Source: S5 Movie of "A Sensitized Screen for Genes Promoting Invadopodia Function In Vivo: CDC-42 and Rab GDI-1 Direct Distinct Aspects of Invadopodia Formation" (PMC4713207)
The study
The anchor cell is a specialised uterine cell that crosses the underlying basement membrane to contact the vulval cells in L3 larvae. It uses invadopodia, small F-actin-rich, membrane-associated protrusions on the cell surface facing the basement membrane (the invasive membrane). The authors screened by RNAi for genes involved in invadopodia and filmed anchor cells in living, anaesthetised worms.

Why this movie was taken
It is the untreated wild-type reference for comparison with RNAi-treated animals. A single panel shows a 3D reconstruction of one anchor cell in lateral view. Cyan is an mCherry-tagged PLCδ PH probe for the phospholipid PI(4,5)P2, expressed in the anchor cell and used as a marker of the membrane from which invadopodia are built. Magenta is laminin::GFP, marking the basement membrane. Spinning disc confocal, one frame per minute, 40 min in total according to the label, played at 10 frames per second. Scale bar 5 µm.

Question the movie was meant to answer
Where in the anchor cell is the PI(4,5)P2 marker found, and does its distribution change over time?

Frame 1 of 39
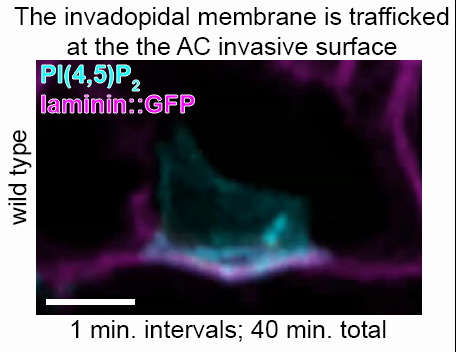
The anchor cell is poised at the uterine-vulval boundary, with its membrane already polarized toward the barrier it must cross. The PI(4,5)P2 probe is concentrated along the basal, invasive membrane, where it overlaps laminin, and is much weaker on the lateral and apical surfaces. The laminin sheet continues beyond the cell on both sides and bows toward the vulval side beneath it, so the cell is probably pushing on it. I see no clear breach, though a small hole could be hidden in a lateral reconstruction.

From other work, netrin and integrin signalling help polarize this surface, and invadopodia assemble and disassemble there within roughly a minute or two, until one breaches the basement membrane. PI(4,5)P2 can recruit actin regulators and marks the membrane they are built from. Such rapid turnover needs a membrane supply, which could come from lateral flow, new secretion or recycling through internal compartments.

The cell also holds a bright, elongated PI(4,5)P2-probe-positive structure about 1.5 µm long, just inside the invasive membrane. It may be a vesicular or tubular compartment, or an infolding of the surface; one frame cannot show which, or which way membrane is moving. The time series will test whether such pools are stable or exchange with the invasive surface, although one-minute sampling will miss many individual invadopodia.

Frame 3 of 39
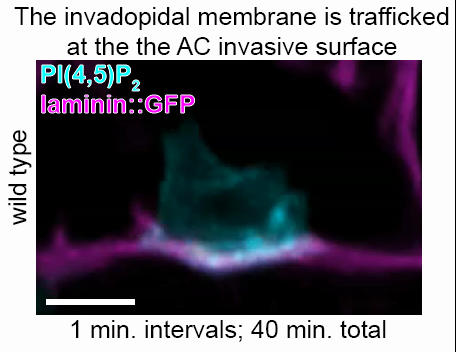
The anchor cell is remodelling its internal PI(4,5)P2-rich membrane within a minute or two, so this pool is not a fixed structure. The elongated body resolves into two parts: a larger one that stays inside the cell, and a smaller one nearer the invasive membrane. By the current frame a bright patch abuts that membrane close to where the smaller part lay.

The simplest reading is that a tubular or multi-part compartment divided and one piece moved to the invasive surface, perhaps to fuse and return membrane for building invadopodia. Docking without fusion, or a fresh infolding of the surface, would look similar, and at one-minute sampling I cannot be sure the patch is the same piece.

The probe stays strongest on the invasive membrane, so polarity holds during this exchange. Its apparent brightening there is weak evidence for delivery, because laminin brightens too. Laminin remains continuous beneath the cell, with no visible breach.

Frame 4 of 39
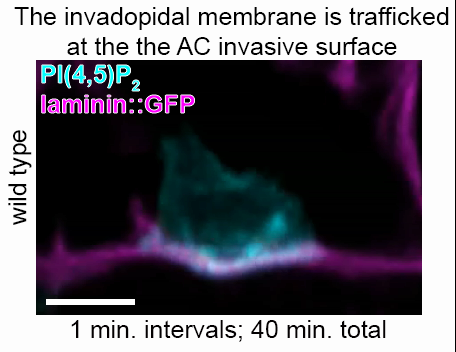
The anchor cell keeps its PI(4,5)P2-rich pools close to the invasive membrane. The patch that reached this membrane is still a distinct spot a minute later, so if it is a delivered compartment, it has not fully flattened into the surface. It could be docked, fusing slowly, or a fold or budding site of the surface itself.

The larger internal body has broadened toward the membrane, and faint probe signal now lies between it and the patch. The two may therefore still be connected, which makes my earlier reading of a clean division less secure. The body has barely moved closer to the membrane, since most of its apparent descent is shared with the basement membrane.

A second, weaker patch has become clearer on the other side of the bowed region, so any exchange is probably not confined to one site. The cell's shoulder above the internal body has also drawn in, but the probe remains basally polarized and laminin shows no visible gap.

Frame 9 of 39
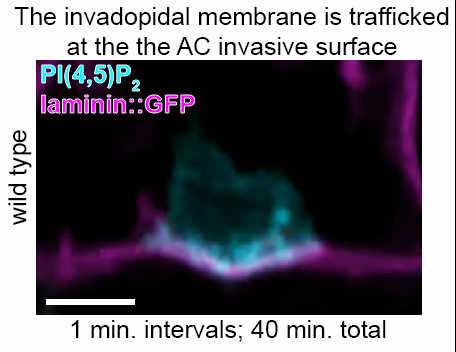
The anchor cell is remodelling its PI(4,5)P2-rich membrane both inside and at the invasive surface over a few minutes, probably by exchange between them. The patch at this surface first brightens, then spreads into a broader, uneven band, while the internal body shrinks to a small spot. That order would fit compartments feeding membrane into the surface, but the invasive membrane beneath the body is no brighter overall at the end, so local PI(4,5)P2 turnover or redistribution within the cell is as plausible.

The body then stops being distinct for one time point, replaced by a faint fan of probe. Hazy laminin lies at the base of this fan, inside the main sheet, so a fold of the invasive face at another depth may be in view and the disappearance need not mean fusion. A minute later a compact body is bright again near the old site, about 2.3 µm above the laminin, with a thin probe-positive strand reaching toward the basal membrane; this could be retrieval, or a compartment about to deliver. A small spot also appears briefly above the patch on the other side of the bow.

The probe-rich zone now extends deeper into the cell, and the bow has deepened slightly, consistent with continued pushing. Laminin shows no clear gap.

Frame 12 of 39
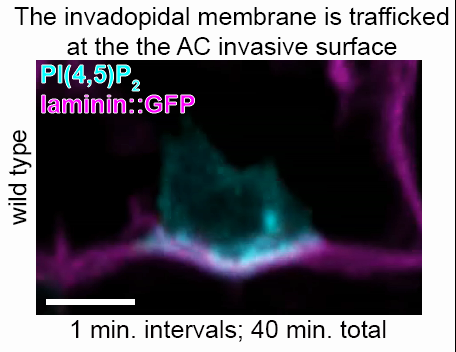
The anchor cell gathers PI(4,5)P2-rich membrane into its internal pool again. Over three minutes the internal body stretches toward the basal membrane, brightens and becomes a compact oval about 2 µm above the laminin. It carries no detectable laminin, so it is probably a genuine internal compartment rather than basement membrane-lined surface seen at another depth. The strand beneath it is no longer distinct, so it looks separate from the surface or joined by something too thin to resolve.

Meanwhile, the deep, ragged probe zone above the invasive membrane thins into a smoother band, so the deepening I noted earlier was temporary. A bright focus beside the tip of the bow sharpens, then spreads or fades, and a small spot on the opposite flank comes and goes within about a minute.

The invasive membrane below the body does not dim as the body grows, and is if anything slightly brighter. Retrieval from that site by endocytosis is therefore possible but not shown. Membrane could come from the ragged zone or from small vesicles, or local PI(4,5)P2 synthesis could brighten the body. The invasive membrane stays enriched, and laminin shows no clear gap.

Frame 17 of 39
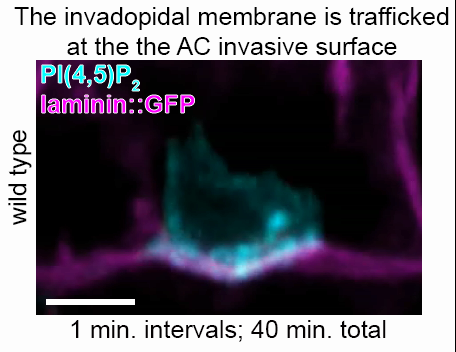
The anchor cell is building up PI(4,5)P2-rich membrane over the tip of the bow while its internal pool stays full. From about two minutes into this interval, the smooth basal band thickens into a deep pocket. This then resolves into a dimmer, partly outlined compartment beside a bright column that runs down to a focus at the tip. The outline suggests a large vesicle or an infolding of the invasive membrane.

The internal body is brightest in the middle of this interval and still bright at the end, when a faint strand again links it toward the basal zone. The internal body and the pocket therefore grow together rather than one at the expense of the other; several compartments probably exchange in parallel, or local PI(4,5)P2 synthesis contributes.

The tip focus lasts about three minutes, longer than a typical invadopodium, so it may be a cluster or repeated assembly at one site. Probe now overlaps laminin strongly there. This could precede a breach, but I see no clear gap.

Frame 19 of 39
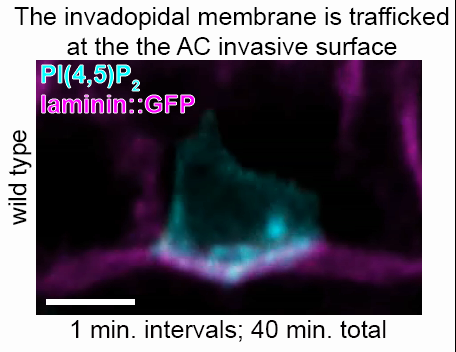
The anchor cell is bringing its internal PI(4,5)P2-rich membrane closer to the invasive surface. Within a minute, the compact body stretches into a column reaching the basal zone. A minute later it is compact again, but roughly 0.5 µm nearer the basement membrane, with diffuse probe signal beneath it. Because the distance is taken from the laminin just below it, this descent is probably real. A tubule extending to the surface and then recoiling would fit, and it could deliver or retrieve membrane. The body keeps most of its signal, so any transfer is partial.

The pocket over the tip of the bow persists but dims, and its bright column is lost, so membrane there may be dispersing or flattening into the surface.

The tip focus survives and now sits right at the point of the bow, which strengthens the idea of a sustained protrusive site. Probe reaches almost to the outer edge of the laminin there. The laminin beneath the focus is as bright as on either side, so the overlap comes from strong probe signal, and there is no sign of thinning or a breach.

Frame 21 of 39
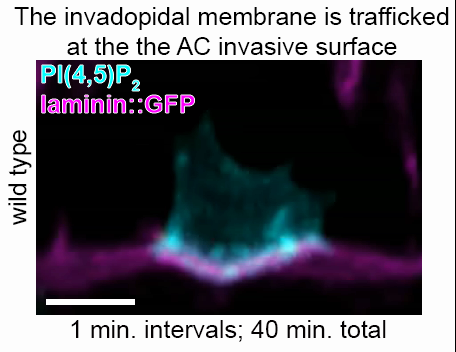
The anchor cell reshapes its internal PI(4,5)P2-rich body into a streak pointing at the invasive surface, where probe gathers into a bright focus. The compact body first elongates, while a patch brightens on the nearby basal membrane. A minute later the body is a slanted streak, about a third dimmer at its peak, above a bright focus at that surface. Partial delivery by fusion, or through a tubule, would produce this. The focus is not clearly the same as the earlier patch, so more than one surface site may be involved.

The timing weakens that reading. In the same minute that the streak dims and the focus forms, neighbouring laminin vanishes, the cell outline changes abruptly and the opposite basal corner also brightens. The sampled volume probably shifted, which could explain part of the loss and the gain. The streak is still there, so most of the internal pool cannot be said to have been delivered.

The pocket over the bow breaks into small puncta, and the tip focus brightens before dimming, consistent with membrane dispersing there, although the last of this also coincides with the shift. Laminin runs unbroken beneath the tip.

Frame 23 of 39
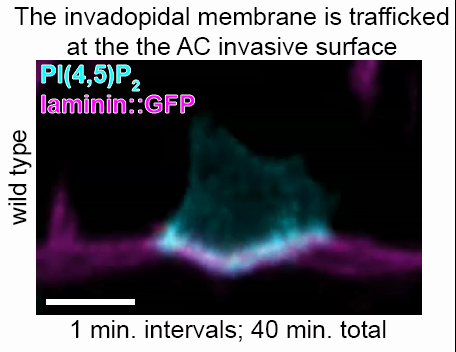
The anchor cell ends this interval with no compact PI(4,5)P2-rich body visible inside and probe spread along the invasive surface. It does not happen at once: for the first minute the slanted streak persists, longer and dimmer, while the focus beneath it stays compact. A minute later both are replaced by a band along that flank of the bow, with faint, ragged probe signal above it.

Fusion followed by lateral spreading of the lipid would produce this, but it is not well supported. The invasive membrane beneath the body gains less than 10% in that minute, while the tip of the bow and the opposite flank gain about 15-20%, so the gain is not centred where the body was. The cell outline and distant laminin also change abruptly then, so a shifted sampled volume may account for much of the loss.

The puncta above the bow fade a minute before that shift, supporting real dispersal or merging there. The tip focus dims and then reappears, favouring repeated assembly at one site over one lasting protrusion. Laminin remains continuous.

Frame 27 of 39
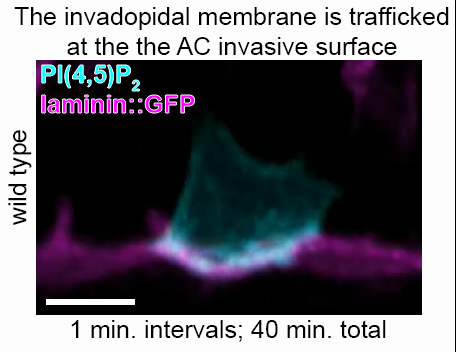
The anchor cell keeps its PI(4,5)P2-rich membrane at the invasive surface for these four minutes, without rebuilding the compact internal body. Only faint, ragged probe signal remains above the flank where that body lay. The cell may have little internal pool at this stage, although a sampled volume that stayed shifted could also hide the body.

Within the surface, the enriched sites change. The tip focus weakens over about two minutes, and a focus appears slightly to one side, while probe on the flank below the former body gathers into a thick patch that reaches within about 0.1 µm of the laminin's outer edge. The patch persists through the last three time points, so it is probably a cluster or repeated assembly of invadopodia rather than a single one. Laminin runs on through this flank and beneath the tip, so the probe presses into the sheet without a visible breach.

A dim, partly probe-outlined pocket re-forms just inside the bow. Over the same minutes laminin also appears inside the bow, on the flank opposite the patch and well above the main sheet. The invasive face may therefore be tilting so that more of it is seen obliquely, and the pocket need not be retrieval or an infolding.

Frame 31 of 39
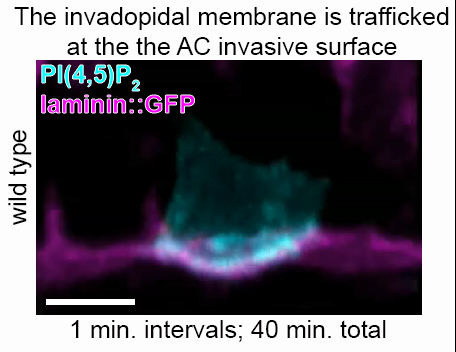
The anchor cell rebuilds an internal PI(4,5)P2-rich body near the old site, then probably delivers part of it to the invasive surface. A faint spot condenses over two minutes into a compact body, about 2 µm above the laminin and dimmer than the earlier ones, while the flank membrane beneath it loses about a tenth of its signal, which fits retrieval. A minute later a sharp focus appears on that flank, and by the end it is a bright band while the body has faded to a diffuse smear. The surface falls as the body grows and recovers as it fades, with no abrupt jump in the sampled volume. This order suggests a retrieval and return cycle lasting a few minutes, though it remains one example.

A second pool gathers just inside the bow and ends as a bright compartment set off from the basal membrane by a dimmer gap. It could be a vesicle or infolding. However, laminin next to it, also inside the bow, now reaches most of the main sheet's brightness, so the laminin-covered invasive face is probably seen obliquely here and the compartment may partly be curved membrane at another depth.

The main laminin sheet still lines the bow without a clear breach.

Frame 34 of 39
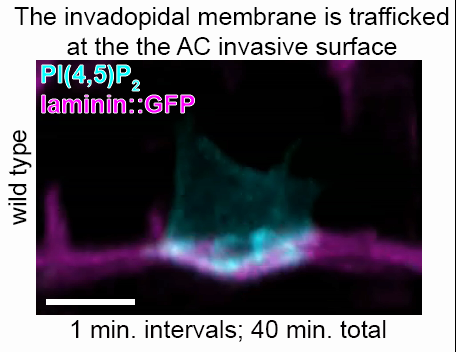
The anchor cell probably draws PI(4,5)P2-rich membrane back from the flank of the bow into a new probe-rich body. The bright flank band first breaks up and spreads inward; a minute later a compact body stands just above it, and by the end laminin on that flank is less masked by probe. A modest loss at the surface, under a tenth, as the body brightens favours retrieval by endocytosis or infolding. The body lies closer to the invasive membrane than the earlier ones, within about 1.6 µm of the laminin, and still reaches toward it, so it may not have detached.

The compartment inside the bow joins a bright tip focus, then dims into a partial outline while the focus persists. Partial delivery to the tip would fit, but a second, bright layer of laminin runs beside the compartment inside the bow, so part of the outline may be the invasive face seen obliquely.

A thin apical process appears as the cell outline and distant laminin change, so a shifted sampled volume may contribute to all of this. The main laminin sheet stays bowed toward the vulval side without a clear breach.

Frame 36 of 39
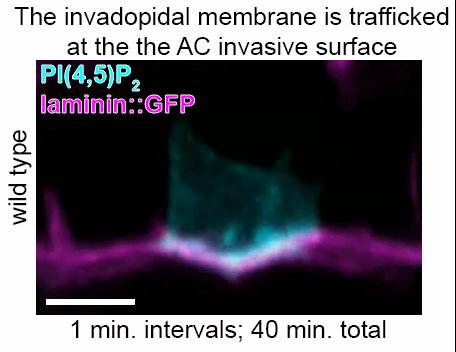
The anchor cell finishes loading its PI(4,5)P2-rich body beside the flank, and the body is then lost from view within about a minute. The body first rounds up into a bright oval and no longer reaches clearly toward the basal membrane, which favours retrieval with detachment over a persistent infolding. It is also poor in laminin, so it is unlikely to be the edge of the basement membrane at another depth. A minute later only a broad smear remains there, merging with a smooth, probe-rich band along the flank.

Fusion and lateral spreading could explain the loss, but the flank band is no brighter after the body fades than before, so delivery is not demonstrated. The second laminin layer inside the bow also drops out in the same minute, and the cell outline changes, so the invasive face was probably re-oriented or the sampled volume shifted. That alone could take the body out of view.

The tip focus sharpens, then spreads along the bow, while the partly outlined compartment above it shrinks to a small spot, perhaps a remnant or a new bud; the same shift could contribute. Probe extends into the laminin at the sharper tip, but I see no clear breach.

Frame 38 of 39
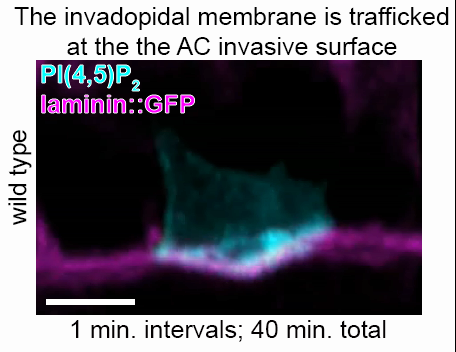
The anchor cell regathers PI(4,5)P2-rich membrane into a compact body just above the same flank of the bow within a minute, and the body is larger and brighter a minute later. The first step occurs while the distant laminin and cell outline hardly change, so a shifted sampled volume is unlikely to explain it. The flank band brightens rather than dims as the body reappears, so simple retrieval from that membrane is not the obvious source. Fusion of internal vesicles, or local PI(4,5)P2 synthesis, would fit better. The body lies about 0.9 µm above the laminin, so close that it may remain joined to the invasive membrane.

Over the bow, the small spot fades to a faint streak; a broader, uneven probe-positive zone then appears, reaching toward the flank body. In that last minute the whole laminin sheet tilts, one flank flattening as the other steepens, while the total bend at the tip changes little. The later growth of the body and the new zone are therefore less secure than the first step. The probe remains basally polarized over continuous laminin, so membrane remodelling continues without a visible breach.

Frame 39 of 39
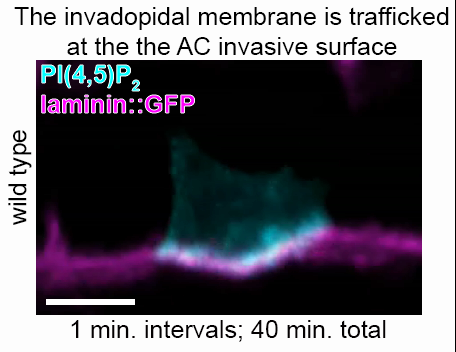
The anchor cell's PI(4,5)P2-rich body shrinks back toward the invasive surface once more. Within a minute, the bright body above the flank becomes a dimmer mound continuous with the probe-rich band, and the uneven zone over the bow thins to a faint haze above a smooth basal line. Fusion and lateral spreading could explain this, but the flank band does not brighten, the laminin spur beside the cell vanishes and the lateral membrane loses definition, so the sampled volume shifted again and the loss may be exaggerated.

Across the movie, the basal enrichment persists while the internal pools repeatedly form and fade near the surface over one to several minutes. Recycling between the invasive membrane and an internal compartment is a good explanation, but gain at one pool rarely matches loss at the other, and the probe reports lipid rather than tracked membrane. Local PI(4,5)P2 turnover and changes in viewing depth therefore remain open. The bow is somewhat deeper than at the start, roughly 1.1-1.2 µm against 0.8 µm, consistent with slow pushing, though tilt contributes. Laminin remains continuous under the bow, so I see no breach by the last frame.

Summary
The anchor cell keeps its PI(4,5)P2-rich membrane polarized toward the basement membrane while repeatedly remodelling probe-rich pools beside it. From other work, netrin signalling is needed to enrich this lipid and actin regulators at the invasive membrane (PMC7815685), and invadopodia are small and dynamic (PMC4771172), so they need a ready membrane supply. At 0 min the probe already lines the invasive surface, with a bright elongated body just inside. This body shrinks and reappears by 8 min, is compact at 11 min, is brightest around 14-15 min, and becomes a streak above a bright surface focus at 20 min. By 22 min most visible probe is along the surface, and no compact body is seen again until about 28 min. That body fades by 30 min; another is present at 32-34 min and again at 36-37 min, closer to the surface. A second, pocket-like pool comes and goes over the bow. Recycling between surface and internal compartments is a good explanation, but not a demonstrated one. The laminin sheet stays bowed toward the vulval side, deepening slightly and probably pushed by the cell, without a visible breach.

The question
The PI(4,5)P2 marker is concentrated on the invasive membrane throughout, about three to four and a half times brighter on display than elsewhere in the cell, with bright pools just inside the basal surface. Its polarity is stable, but its fine distribution changes within one to several minutes. The movie answers location and change clearly: compare the elongated body in frame 1, the compact body in frame 12, the streak and surface focus in frame 21, the bodies near the bow in frame 34 and the mostly basal band in frame 39. It answers mechanism only partly. Minute by minute, the internal body and the membrane beneath it do not rise and fall in opposition; only the episode at 27-30 min shows the surface dimming and recovering in turn. Several sudden losses, notably at 19-20 and 21-22 min, coincide with shifts in the sampled volume. Lipid turnover and infoldings also remain possible, and individual invadopodia are not resolved without an actin marker.

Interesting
1. The internal body repeatedly appears above the same flank of the bow. This could mark a fixed recycling station, perhaps endosomal or lysosomal; in other work, lysosomal exocytosis delivers membrane to the anchor cell's protrusion (PMC7815685). I am confident that bodies recur there. The early ones, mostly 1.5-2.3 µm above the laminin, are probably internal; the last ones, within about 1.3 µm at 34 and 37 min, may still join the surface. Co-imaging Rab or lysosomal markers, with photoconversion of a membrane protein, would test identity and direction.

2. A partly outlined pocket forms over the bow, most clearly around 15-17 and 30-33 min. It could be a large endocytic vesicle, or an infolding still open to the outside. I am moderately sure of the first. The second is doubtful, because a layer of laminin nearly as bright as the main sheet lies beside it inside the bow, as expected if the invasive face is tilted into view. Faster volumetric imaging with an extracellular pH-sensitive tag, or electron microscopy, could distinguish these.

3. The laminin sheet stays bowed for 38 min without visible rupture, and the bow deepens from about 0.8 to 1.1-1.2 µm. Slow, sustained pushing would fit. My confidence is low, because tissue tilt contributes and the sharpness of the bend shows no reliable trend. Imaging F-actin with laminin, then acutely inhibiting Arp2/3, would show whether actin drives the bend.

